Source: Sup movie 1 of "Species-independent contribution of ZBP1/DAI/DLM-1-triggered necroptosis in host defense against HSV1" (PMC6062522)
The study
The authors infect mouse and human cells with HSV1, either wild-type or with a mutated or missing viral protein ICP6, and ask how host cells respond and which host proteins matter. Cells are followed live with fluorescent dyes.

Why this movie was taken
It is one of two time-lapse movies that accompany the basic description of infected mouse embryonic fibroblasts (MEFs). The text cites both for wild-type and mutant virus; the caption does not say which virus is shown here, and the cell genotype (probably wild-type) is not stated either. Hoechst 33342 (blue) stains the nuclei of all cells. Sytox Green (green) cannot enter cells with an intact membrane and stains nucleic acid when the membrane is permeable; overlap of the two looks cyan. In the paper's assay, dyes were added after 1 h with virus. Single field, 25 frames; no clock is printed and the frame interval is not given. Scale bar 200 µm.

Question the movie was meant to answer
Do the membrane integrity and nuclei of infected fibroblasts change over the filmed period, and if so when and in what share of cells?

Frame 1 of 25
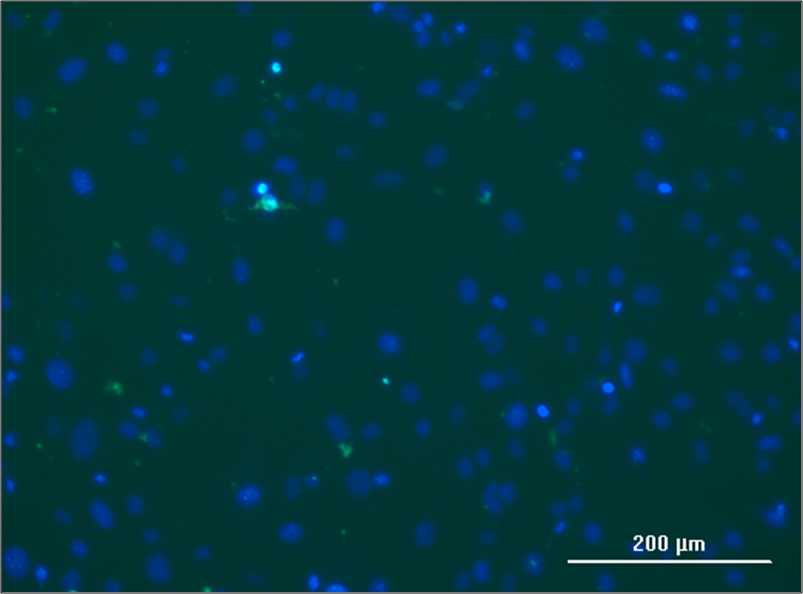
Nearly all of these mouse embryonic fibroblasts still have intact plasma membranes early in infection: of well over a hundred Hoechst-stained nuclei, only about three or four also carry strong Sytox Green. Hoechst crosses living membranes and binds DNA, so it marks every cell, whereas Sytox reaches the nucleus only once the membrane has failed. Most nuclei are smooth ovals, several with the bright chromocentres typical of mouse heterochromatin, so their chromatin looks like that of interphase cells.

A few nuclei are small, compact and intensely Hoechst-bright yet exclude Sytox; these could be mitotic or condensing in early apoptosis, and one frame cannot separate them. The few Sytox-positive cells, including an adjacent pair, probably died before filming or during plating. The faint, irregular Sytox patches lying mostly outside nuclei are probably nucleic acid from dead cells.

HSV1 enters by membrane fusion and delivers its genome to the nucleus. From other work, ICP6 uses its RHIM domain to engage RIPK1 and RIPK3; in mouse cells this can activate RIPK3, which phosphorylates MLKL and ruptures the membrane (necroptosis), whereas in human cells ICP6 blocks that pathway. The test here is whether Sytox entry spreads beyond this low baseline, and whether nuclei shrink or fragment first, as apoptosis would predict.

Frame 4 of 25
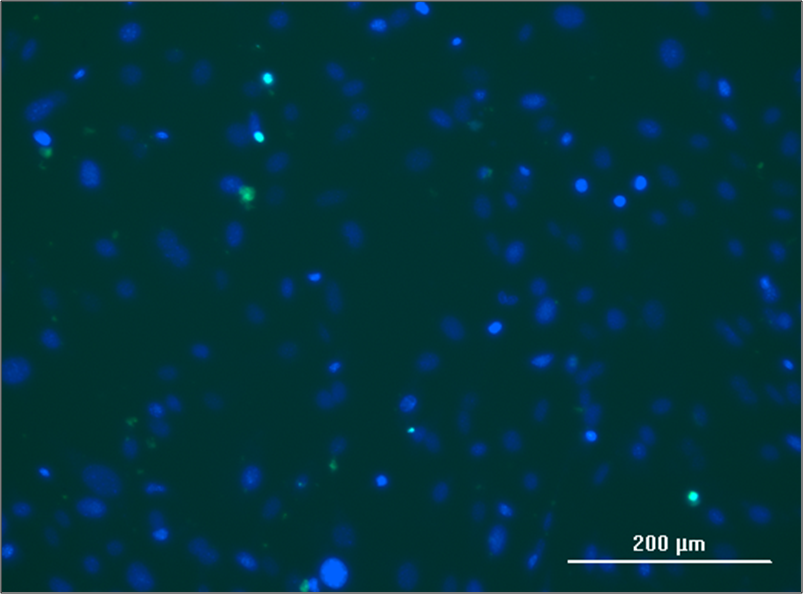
The fibroblasts are still mostly alive, and Sytox entry has not spread. Only about four or five compact nuclei stain strongly, much as at the start, among well over a hundred that exclude the dye. Strongly Sytox-positive bodies come and go at different places between frames, which suggests loose dead cells drifting through rather than attached cells lysing in turn. Neighbouring nuclei shift in different directions by up to several nuclear diameters, so the cells are probably crawling, which requires an intact membrane and working actin.

Three compact, Hoechst-bright, Sytox-excluding nuclei now sit close together. They could be rounded mitotic cells or early condensation, but similar nuclei were present from the first frame, so this is not yet a trend. No widespread shrinkage or fragmentation precedes Sytox entry.

The adjacent dead pair has come apart, which also suggests loose bodies. Within one frame its lower, Hoechst-intense body is gone from the irregular Sytox patch on which it lay, and the other body then moves away. The patch itself stays, now against a nucleus that excludes Sytox, so it is probably nucleic acid from a dead cell stuck to the dish or to a living neighbour.

If infection triggers necroptosis here, the cells are probably still in the lag while viral protein accumulates.

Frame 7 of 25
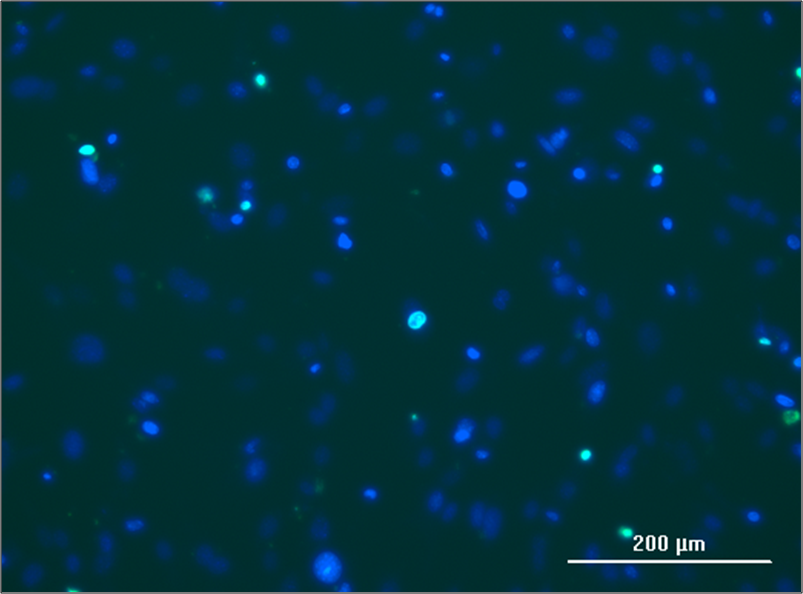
Membrane rupture has now begun in attached fibroblasts. Strong Sytox staining has risen from about four nuclei to about ten, still a small minority of the field. A central nucleus shows the order: its Hoechst signal first rises sharply while Sytox is still excluded and the nucleus stays large, then one frame later Sytox floods in, with clumped chromatin still inside a single outline. A nucleus at the left edge follows the same course two frames earlier.

The Hoechst rise probably means faster dye entry or failing efflux as the membrane weakens, though cell rounding or chromatin condensation could add to it. Lysis of an unfragmented nucleus favours necrotic death and fits necroptosis, but virus-driven lysis without RIPK3 would look similar.

I earlier left the compact Hoechst-bright nuclei open; at least one, at lower right, becomes Sytox-positive, so some are dying cells. Another large nucleus, upper right of centre, is now intensely Hoechst-bright and Sytox-negative, probably about to lyse.

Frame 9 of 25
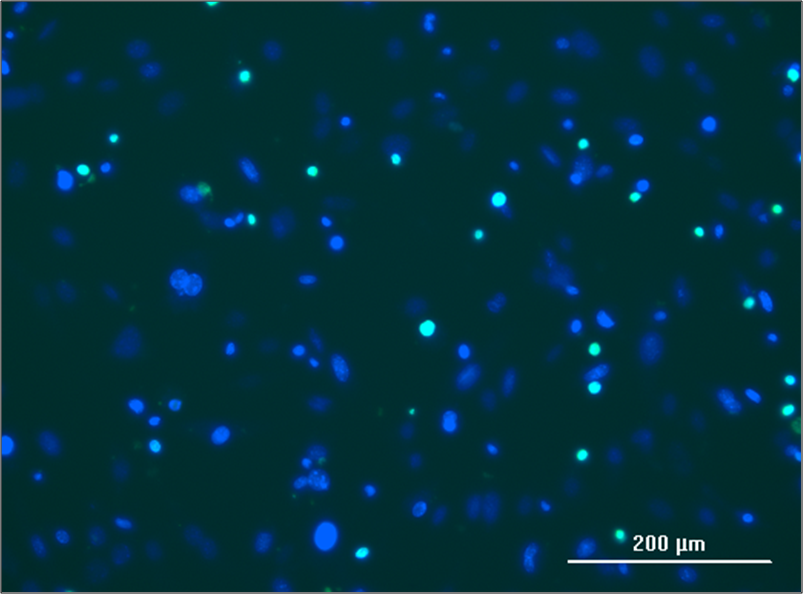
Membrane failure is now accelerating across the infected fibroblasts: strongly Sytox-positive nuclei rise from about ten to about fourteen one frame later, then to roughly two dozen. They are scattered and remain a minority, as expected if each cell lyses when its own infection reaches a threshold, though asynchronous entry and spread of a death signal are not separable here.

The large Hoechst-bright nucleus above and right of centre supports the earlier prediction. It excludes Sytox for one more frame, then takes it up while becoming smaller and rounder, so the lag before rupture varies between cells. The central nucleus loses its clumped pattern and compacts after Sytox entry, without fragmenting; this resembles necrotic pyknosis.

More cells are entering the pre-lytic state. A touching pair of faint nuclei, left of centre, brightens in Hoechst and rounds up while still excluding Sytox. Brightness alone is not a sure sign, however: a nucleus near the bottom edge, more than three times the usual area, has been Hoechst-bright since frame 2 and still excludes Sytox. It may be a polyploid cell with more DNA to stain, or one that stays pre-lytic for long. The order fits necroptosis, but without RIPK3 or MLKL inhibition the pathway remains unproven.

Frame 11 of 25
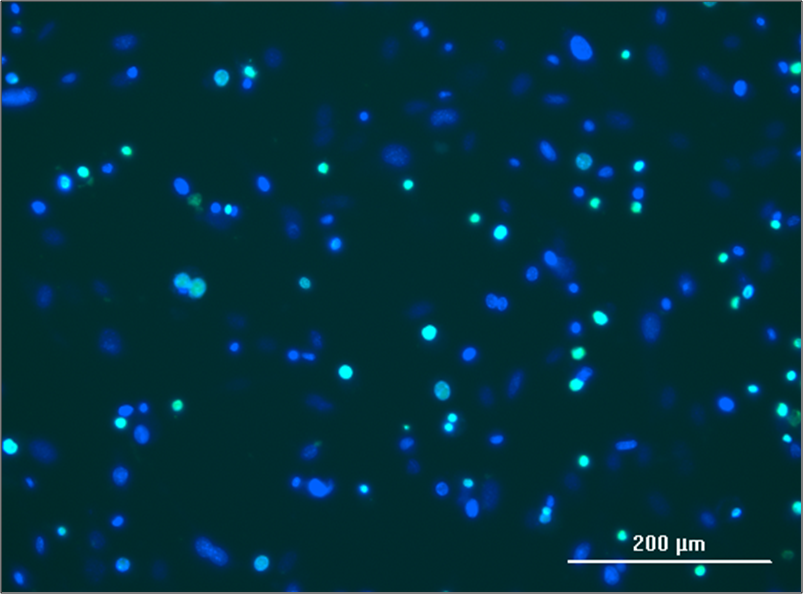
Membrane failure has spread quickly through the infected fibroblasts: strongly Sytox-positive nuclei roughly double, from about two dozen to about fifty, a little over a quarter of those visible. The touching pair left of centre bears out the pre-lytic reading. Both nuclei stay bright and Sytox-negative for one more frame, then admit the dye together, so they probably share one cytoplasm (a binucleate or virus-fused cell).

A nucleus just below centre shows the sequence: it brightens in Hoechst, then takes up moderate Sytox while still large and textured. Another, to its left, goes from a textured oval to a compact, intensely stained sphere in one frame, so shrinkage closely accompanies or follows rupture. Not every death looks alike: beside the first, a bilobed bright nucleus separates into two small bodies as Sytox enters, which could be apoptotic fragmentation or two overlapping cells.

More nuclei, including a large one near the top, have brightened while excluding Sytox, so further lysis is likely. The large bottom nucleus appears to have left the field, leaving its fate unknown.

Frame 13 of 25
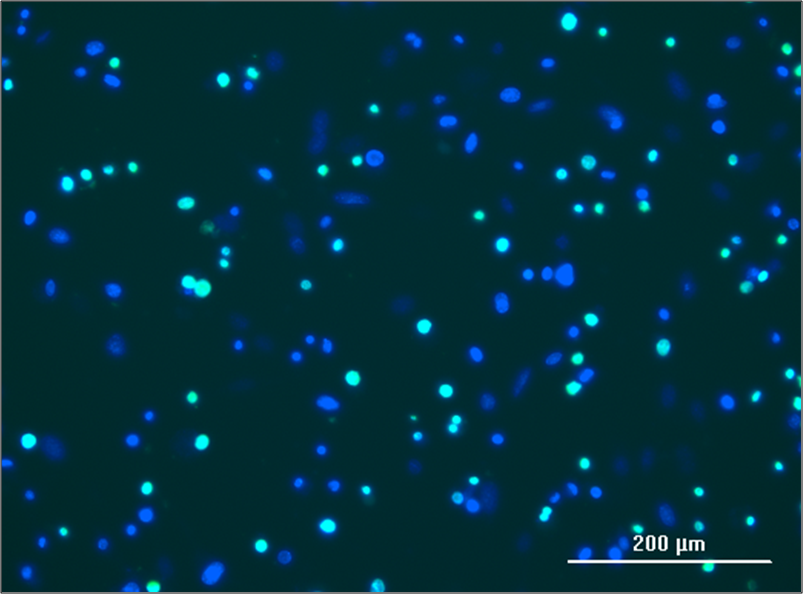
Membrane rupture keeps spreading through the infected fibroblasts: strongly Sytox-positive nuclei rise from about fifty to about seventy, a little over a third of those visible. The increase is no longer a doubling, but the pool of cells close to rupture is still being refilled. Fewer nuclei are large and faint, and more are Hoechst-bright while excluding Sytox, including a large uniform one right of centre.

The large nucleus near the top lyses as predicted: Sytox enters while its chromatin is still textured, and one frame later it is a small, uniform, intense body. The touching pair left of centre compacts likewise. These cases strengthen the view that full condensation often follows rupture. Another nucleus, right of centre, brightens and then admits Sytox over two frames without fragmenting, which fits necroptosis or another lytic death.

Some small, already compact nuclei also turn Sytox-positive. They may be rounded cells lysing late or apoptotic cells undergoing secondary necrosis; the dyes alone cannot distinguish these.

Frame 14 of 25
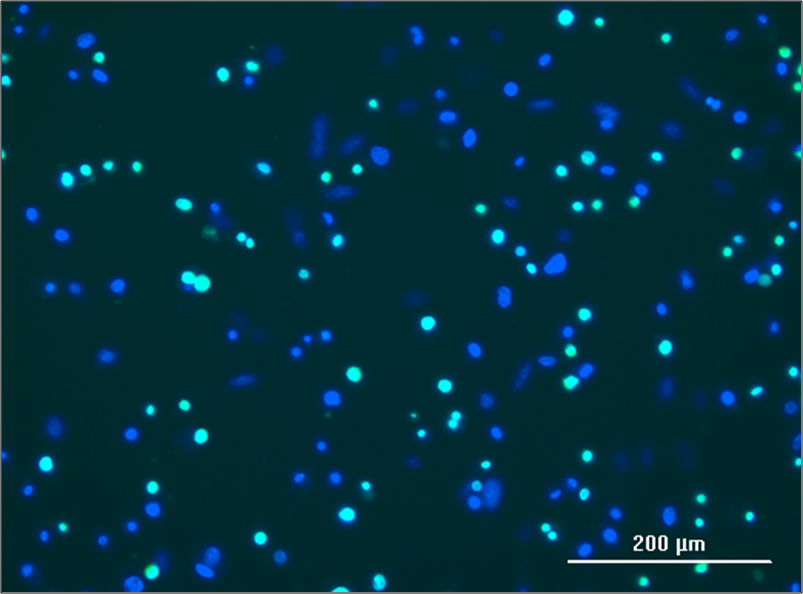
Membrane failure continues one cell at a time and at an unchanged pace: strongly Sytox-positive nuclei rise from about seventy to about eighty in a single frame, matching the ten or so gained per frame just before, and now make up a little over 40% of those visible.

The two small nuclei beside the large uniform one, right of centre, take up Sytox, while the large one, just as Hoechst-bright, still excludes it. Hoechst brightening therefore marks cells at risk but does not time rupture precisely. Both small nuclei were compact before Sytox entry, so condensation need not wait for lysis. That order fits late-stage apoptosis as well as necrotic death in a rounded cell. Well below and right of them, another condensed, Sytox-negative nucleus appears to become positive.

Recruitment continues. The large faint nucleus in the lower-centre cluster brightens in Hoechst while keeping its texture, and an oval nucleus left of centre becomes rounder. Both still exclude Sytox and are probably pre-lytic.

The cells have also nearly stopped crawling. Nuclei that still exclude Sytox now move only about 3-4 µm between frames, against at least 12 µm at the start, so migration is failing before the membrane does.

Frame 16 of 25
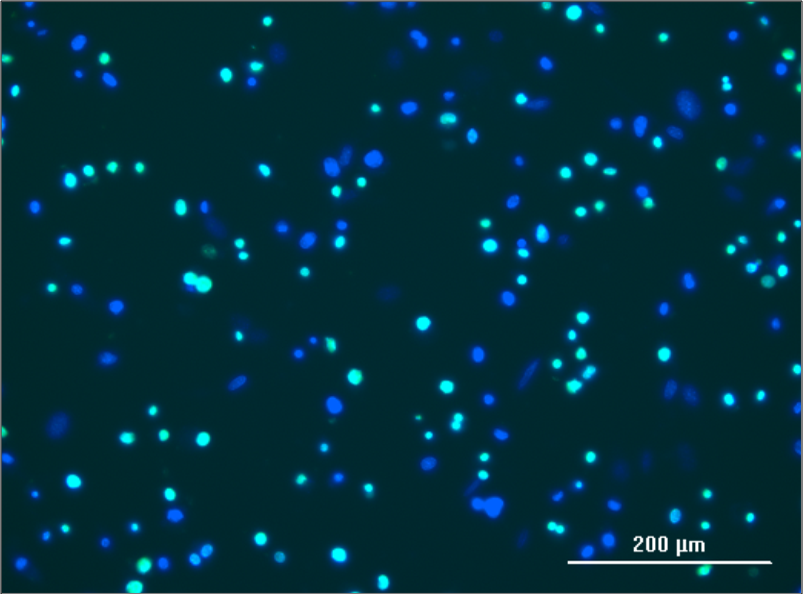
Membrane rupture is still spreading steadily, and strongly Sytox-positive nuclei rise from about eighty to roughly a hundred, now about half of those visible. The gain per frame is close to that of the preceding frames, so the pool of susceptible cells is not yet running out.

The large uniform nucleus right of centre finally admits Sytox, after excluding it for one further frame while smaller neighbours were already positive. It shrinks but stays in one piece, so in this cell prolonged Hoechst brightening preceded a lytic, non-fragmenting death. In the cluster below and right of it, an oval nucleus becomes small and positive within one frame, while a neighbour admits Sytox with uneven chromatin.

Recruitment also continues. Left of centre, two long, faint nuclei become shorter and Hoechst-bright, and the large lower-centre nucleus becomes rounder and uniform; all exclude Sytox. The shortening probably reflects cells rounding up as adhesion fails. A few faint, textured nuclei persist, perhaps infected later or less susceptible.

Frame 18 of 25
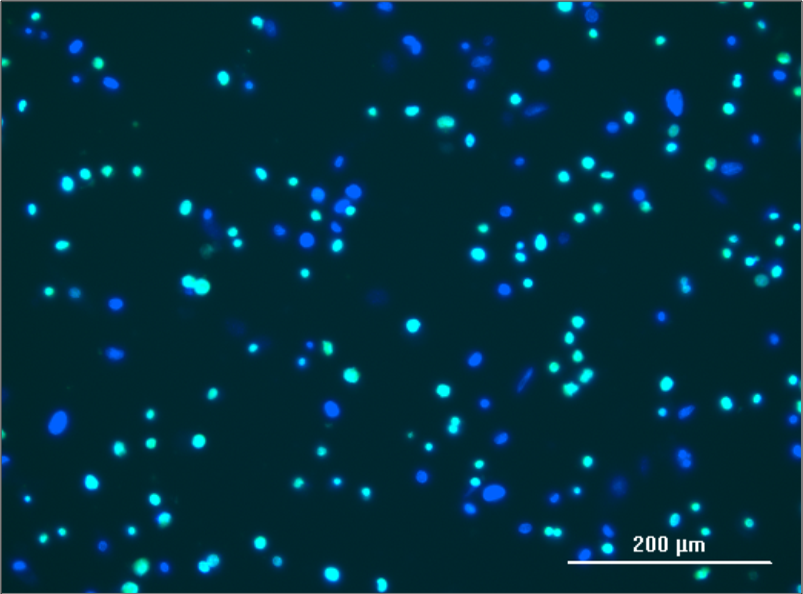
Membrane rupture continues without an obvious slowdown: strongly Sytox-positive nuclei rise from about a hundred to roughly 115, around 60% of those visible. Late cells are now joining. I suggested that persisting faint nuclei might be less susceptible, but several were simply delayed. A large textured nucleus at upper right and another at far left become intensely and uniformly Hoechst-bright while still large and excluding Sytox, so both are probably pre-lytic.

An elongated nucleus left of centre shows the later steps: it admits moderate Sytox as it shortens, then one frame later is a compact, strongly stained, unfragmented body. An already bright oval at upper centre lyses within one frame. These single-body deaths still favour necrotic lysis, although a nucleus at right takes up Sytox as two lobes, which could be fragmentation or two overlapping nuclei.

The large lower-centre nucleus stays Hoechst-bright and Sytox-negative, again showing a variable delay before rupture.

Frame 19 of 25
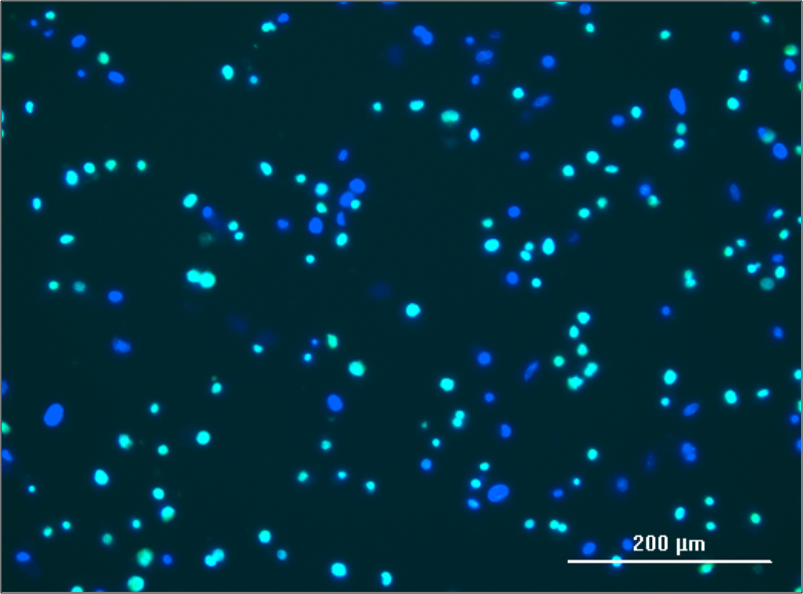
Membrane rupture continues at much the same pace, with about ten more fibroblasts crossing the threshold in this single frame: strongly Sytox-positive nuclei rise from about 115 to roughly 125, a little over 60% of those visible. In the cluster left of centre, one rounded, Hoechst-bright nucleus admits Sytox while similarly bright neighbours still exclude it. The two-lobed nucleus at right goes from partial to strong Sytox staining, but its lobes stay touching without breaking up further, so fragmentation and two overlapping nuclei remain equally possible.

Late cells keep entering the pre-lytic state. At upper right, a textured nucleus probably becomes a brighter, smoother oval while shifting several nuclear diameters along with a weakly Sytox-positive neighbour. If I have matched them correctly, the two may be attached and moving as adhesion fails. A faint nucleus nearby also brightens without Sytox.

The large lower-centre, far-left and upper-right nuclei still exclude Sytox despite strong Hoechst staining, so this state can last at least several frames in some cells.

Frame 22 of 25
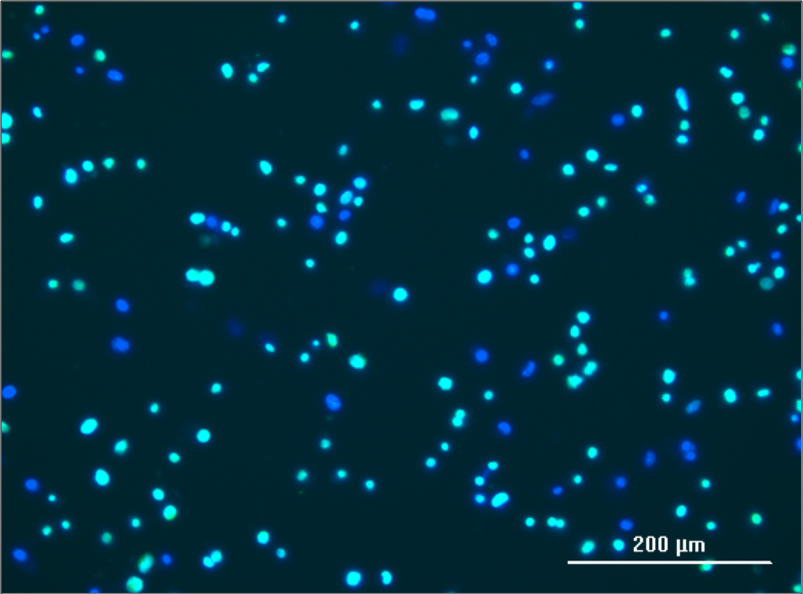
Membrane rupture is now completing in the late group of fibroblasts: strongly Sytox-positive nuclei rise from about 125 to roughly 145, a little over 70% of those visible. All three large nuclei that had stayed Hoechst-bright and Sytox-negative admit the dye. The lower-centre and far-left nuclei first stain with their chromatin still patterned, then become intense and more uniform one frame later; the upper-right nucleus fills while still elongated. None fragments, so prolonged Hoechst brightening here preceded lytic death, as necroptosis would predict without proving it.

The speed of entry varies. Two rounded nuclei in the cluster left of centre become strongly positive within one frame, whereas a small compact nucleus below centre stains gradually over three, perhaps because its membrane leaks slowly.

Other bright nuclei, including an oval above the lower-centre group, now show weak, uneven Sytox and are probably beginning to leak. A long nucleus right of centre shortens and brightens without Sytox, so recruitment continues, although few large, faint nuclei remain.

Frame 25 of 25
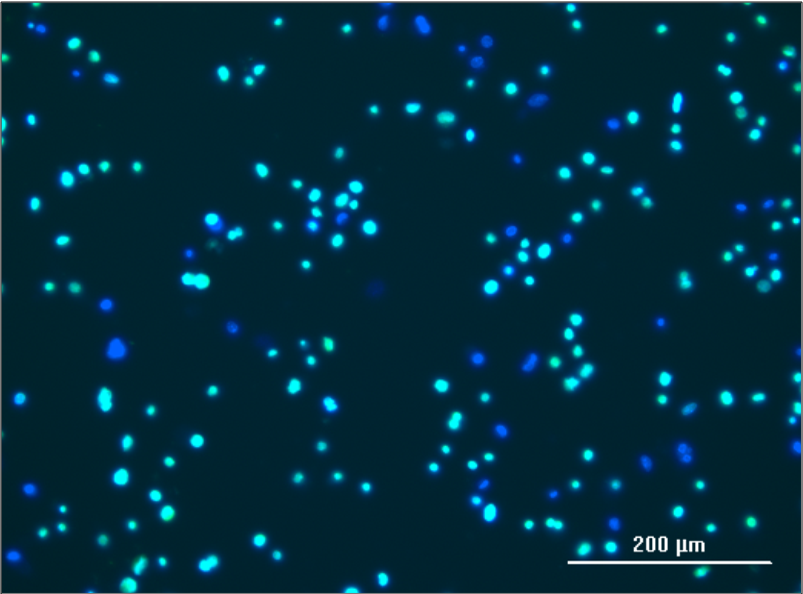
Membrane rupture continues to the end of filming but has slowed: strongly Sytox-positive nuclei rise only from about 145 to a little over 150 in three frames, a little over three-quarters of those visible, against roughly ten per frame at mid-movie. Fewer intact cells remain, and those that do also fail at a lower rate, so they may be infected late or more resistant. The oval above the lower-centre group was indeed leaking. Sytox fills it patchily over three frames without breaking it into separate bodies, whereas a nucleus at upper left becomes strongly positive in one frame. Nuclei in the left-of-centre cluster and at the left edge are partly stained, probably early in lysis.

About forty nuclei still exclude Sytox, mostly Hoechst-bright. A large textured one at left becomes brighter, larger and more uniform, possibly swelling before lysis, and a faint neighbour also brightens. Several Sytox-positive bodies shift far, consistent with detached dead cells.

Over the movie, membranes stayed largely intact until about frame 7, and roughly half had failed by frame 16. Mostly unfragmented nuclei and Hoechst brightening before rupture fit lytic death such as necroptosis, but cannot identify the pathway or attribute it to ICP6.

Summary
HSV1-infected fibroblasts lose plasma membrane integrity one cell at a time, after a lag. Hoechst marks every nucleus, and Sytox Green reports rupture. Through frame 4 only about four or five nuclei were Sytox-positive, and the cells appeared to crawl. Rupture in attached cells had begun by frame 7 (about ten positive) and accelerated to two dozen at frame 9 and fifty at frame 11. It then ran at about ten cells per frame, reaching roughly half of nuclei by frame 16 and about 60% by frame 18, and slowed at the end to a little over three-quarters at frame 25. Many nuclei first brightened in Hoechst while excluding Sytox, then admitted it and became small, smooth single bodies. Some had already condensed, and a few looked lobed.

From other work, ICP6 can engage RIPK1 and RIPK3, and in mouse cells it triggers RIPK3-dependent necroptosis, in which MLKL drives membrane rupture [PMC4859980]. Mostly unfragmented lysis fits this, but also other lytic deaths or apoptosis with secondary necrosis. The movie shows rupture, not its pathway.

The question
Yes: both membranes and nuclei change, and the movie answers this clearly for timing in frames and approximate share of cells. Frame 1 gives the low baseline (about 2%), frame 9 shows a scattered minority permeable (about 13%), frame 16 about half, and frame 25 a little over three-quarters; about forty nuclei still exclude Sytox. Large, textured nuclei largely give way to compact, uniform ones.

The answer is partial in other respects. Shares are estimates, because cells move in and out of the field and faint nuclei are easily missed. Clock time is unknown. In the paper's companion movie the strongly Sytox-positive share stays near 5% until about frame 20 and reaches only about an eighth by its last frame. If staining and illumination were the same, dyes and light alone do not explain the deaths here. Its virus and cells are not stated here, however, so without a labelled uninfected, mutant-virus or inhibitor comparison the death cannot be assigned to infection, ICP6 or necroptosis.

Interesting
First, Hoechst brightening precedes rupture by a variable delay: the large lower-centre nucleus is bright and uniform by frame 15 but admits Sytox only at frame 20. Sytox-excluding nuclei brighten between two- and threefold over this movie but hardly at all in the companion, so slow dye loading alone is unlikely. It could reflect altered dye transport or chromatin condensation. I am confident of the order, unsure of the cause. Imaging with a histone-FP reporter and efflux inhibitors, plus MLKL-deficient cells, would separate these.

Second, the touching pair left of centre brightens together (frame 9) and admits Sytox together by frame 11. Shared cytoplasm, from binucleation or viral fusion, is plausible; confidence is moderate. A membrane marker, or mixing two differently labelled cell populations, would test it.

Third, cells stop migrating before they rupture. Nuclei that still exclude Sytox move at least 12 µm between early frames, about 7 µm by frame 8 and about 3 µm by frame 15, and cells that can be followed show no further drop at the moment of Sytox entry. Afterwards many stay anchored: a row of four Sytox-positive nuclei at upper left holds position from frame 14 to 25. The companion movie also slows, with few deaths, so the arrest probably reflects infection, culture or imaging conditions rather than lysis. I am confident of the order, unsure of the cause. Tracking cells with labelled actin and paxillin, beside uninfected cells under the same illumination, would test it.

